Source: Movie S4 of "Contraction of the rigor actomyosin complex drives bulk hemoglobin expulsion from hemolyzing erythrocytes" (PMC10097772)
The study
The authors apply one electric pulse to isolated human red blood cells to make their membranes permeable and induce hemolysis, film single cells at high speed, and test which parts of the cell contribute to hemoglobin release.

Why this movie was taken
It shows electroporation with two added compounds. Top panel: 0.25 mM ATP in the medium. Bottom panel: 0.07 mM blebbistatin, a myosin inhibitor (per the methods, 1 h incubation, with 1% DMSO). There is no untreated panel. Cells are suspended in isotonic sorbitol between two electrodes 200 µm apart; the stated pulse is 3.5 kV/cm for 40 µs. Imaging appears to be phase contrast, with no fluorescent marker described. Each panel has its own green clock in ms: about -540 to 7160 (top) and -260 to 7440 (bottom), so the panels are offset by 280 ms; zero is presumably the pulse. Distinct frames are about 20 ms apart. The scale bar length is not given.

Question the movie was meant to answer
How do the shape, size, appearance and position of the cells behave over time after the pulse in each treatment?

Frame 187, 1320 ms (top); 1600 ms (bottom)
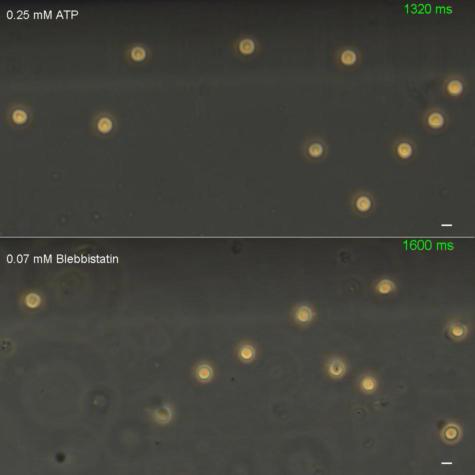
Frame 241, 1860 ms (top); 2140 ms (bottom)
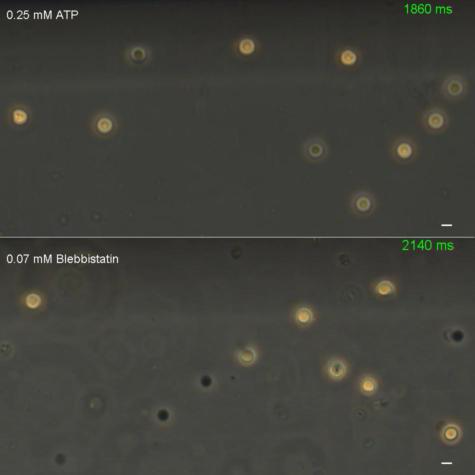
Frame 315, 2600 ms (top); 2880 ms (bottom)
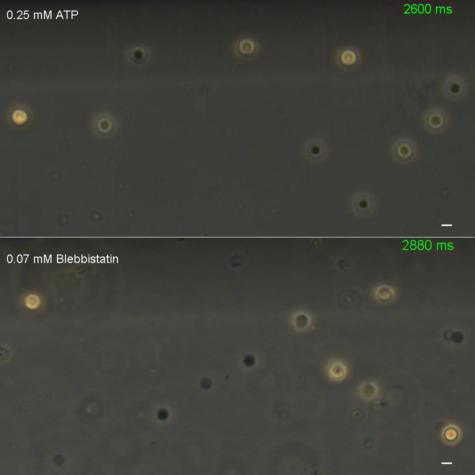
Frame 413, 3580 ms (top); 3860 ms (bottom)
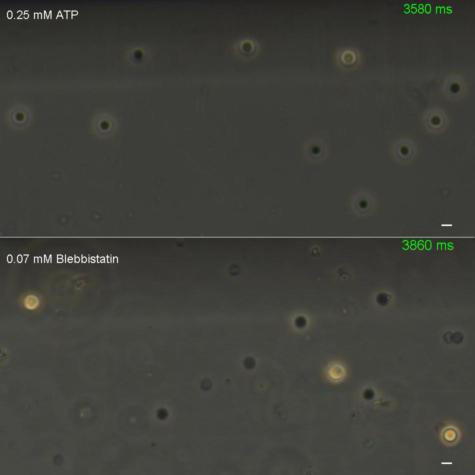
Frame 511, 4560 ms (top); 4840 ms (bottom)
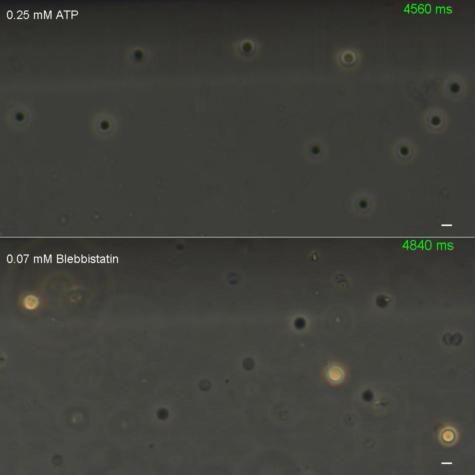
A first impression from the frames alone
Emptying cells shift in one common direction, away from the shaded upper strip, implying one preferred leaking pole. Frames: the lower-left, lower-middle, elongated, central, notched, lower-pair and late cells end farther from the shaded strip than they began, with part of the movement concentrated around emptying. Where visible, the plume or open rim is on the opposite side. Inference: if the strip marks an electrode, the hemoglobin-sized opening forms preferentially at the same field-facing pole. Established knowledge: resting potential makes electroporation asymmetric between the two poles. At this scale inertia is negligible, so a jet cannot coast. Displacement by expelled volume must compete with phoresis in the ion and hemoglobin gradients of low-salt sorbitol, and with background flow.

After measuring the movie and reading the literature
Leaking red cells all jump one way
In one movie of blebbistatin-treated red blood cells, all nine cells that could be followed jerked away from the shaded edge as they lost their hemoglobin, which fits the paper's own statement that the leak opens at the pole facing the negative electrode.

Two tests that the cause needs, reversing the pulse and changing the medium's salt, cannot be run on these movies. What follows is solid on direction and open on mechanism.

In the blebbistatin panel, red cells lose their hemoglobin one after another between about 1.1 and 6 s after the pulse. Nine of nine cells that could be tracked through this step burst away from the shaded strip, by 3.5-8.4 px at 3.8-18.4 px/s, while non-emptying neighbours reached at most 1.7-4.5 px/s; a tenth was lost. Directions cluster within 16 degrees. A synthetic cell that darkens in place gives at most 1 px of false shift, in the opposite direction, and none at the end. Specks on the glass are still, but suspended specks drift left and away from the strip, so total displacements overstate the effect.

Some measurements go against a simple jet. In eight of nine cells the motion continues at 1.1-4.6 px/s after the cell has emptied, and one cell slips back. Before emptying, only six of nine drift away faster than an intact cell. ATP cells empty more slowly and barely move, nine of ten with the same sign in the emptying window.

In untreated Movie S1, 76 of 79 moving cells go toward the lower electrode just after the pulse and none toward the upper. Later the bias weakens, with 5 of 29 fast moves going the other way.

The source paper already offers the explanation: anode-directed drift, and a largest pore at the cathode-facing pole that becomes the hemolytic hole. Yet its own examples of emptying tracks point in various directions (Figs. 1K and 2C3), and it shows the hole rotating. Fig. 4 gives blebbistatin's effect on speed and distance, not direction. The first reader's inference of one leaking pole is thus in print; its tight alignment while emptying under blebbistatin is not plotted.

A one-sided leak most likely sets the direction (0.8). Whether outflow or phoresis in the leaked solutes moves the cell is undecided: motion after emptying favours phoresis or an unseen continuing leak, and the authors' jet fit also falls below their late speeds. That the strip is the cathode side is inferred. The reader's resting-potential reason is incomplete, since it favours the anode-facing pole while larger pores are proposed at the cathode side.

Directions are tighter here than in S1 (p = 0.002), but with one movie each, different tracking and no DMSO movie, this shows no drug effect. The finding is real and mostly already explained.

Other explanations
1. Flow or stage drift as the cause of bursts: 0.03. Glass specks are still, and in 9 of 9 windows no non-emptying cell was as fast. Flow does explain part of the net displacement.
2. Centre-finding bias: 0.02. The synthetic fixed cell gives at most 1 px, in the wrong direction, and 0 at the end.
3. Diffusiophoresis in the solute leaking from one side: 0.35 as the main driver. For: low-salt sorbitol medium, and motion outlasting emptying in 8 of 9. The authors' own jet model also falls to zero before the measured speeds in untreated cells do (Fig. 5C). Against: ATP cells empty with little motion, but 10 of 10 do so slowly (680-2480 ms), so this is weak; one blebbistatin cell moved back. It too needs a one-sided leak. Not tested.
4. Continuing field or electrode products: 0.03. Bursts come 1.1-5.1 s after a 40 us pulse, at each cell's own time.
5. Resting potential as the reason for the pole: untested. Reviews say it favours the anode-facing pole, with fewer, larger pores proposed at the cathode side, and that models do not explain all cases.

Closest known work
PMC10097772 (source paper, opened): nearest. Same cells, same pulse, same explanation. Left as new: only the count of directions during emptying under blebbistatin (9 of 9), which it films but does not plot.
PMC8588460 (opened): anode/cathode asymmetry review and data; cites Saulis 1993 and Tekle 1994 for fewer, larger cathode-side pores, and Sowers 1986/1988 for cathode-side FITC-dextran in human erythrocyte ghosts. No cell motion in the passages read.
PMC5910485 (opened): asymmetric dye transport in U-937 cells; says models do not explain every case. No cell motion in the passages read.
Marsden 1981, Zade-Oppen 1998, Baumann 1999 (jets and movement of hemolyzing cells): known only through the source paper's citations, not opened.

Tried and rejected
Stage drift. Flow as the cause of the bursts. Tracker bias (synthetic cell). Using total start-to-end displacement: rejected, since flow contributes. Saying that all ghosts keep their shift: corrected to 8 of 9. Saying that all cells drift away before emptying: only 6 of 9 beat an intact cell. Angular plume measure: kept only as support, biased by motion. S1 nearest-neighbour linking: unreliable in a crowded field, replaced by frame-pair matching. S1 emptying-stage angles: fast cells are lost, so weak. First reader's 'nearly all cells that empty': narrowed to 9 tracked, 1 lost.

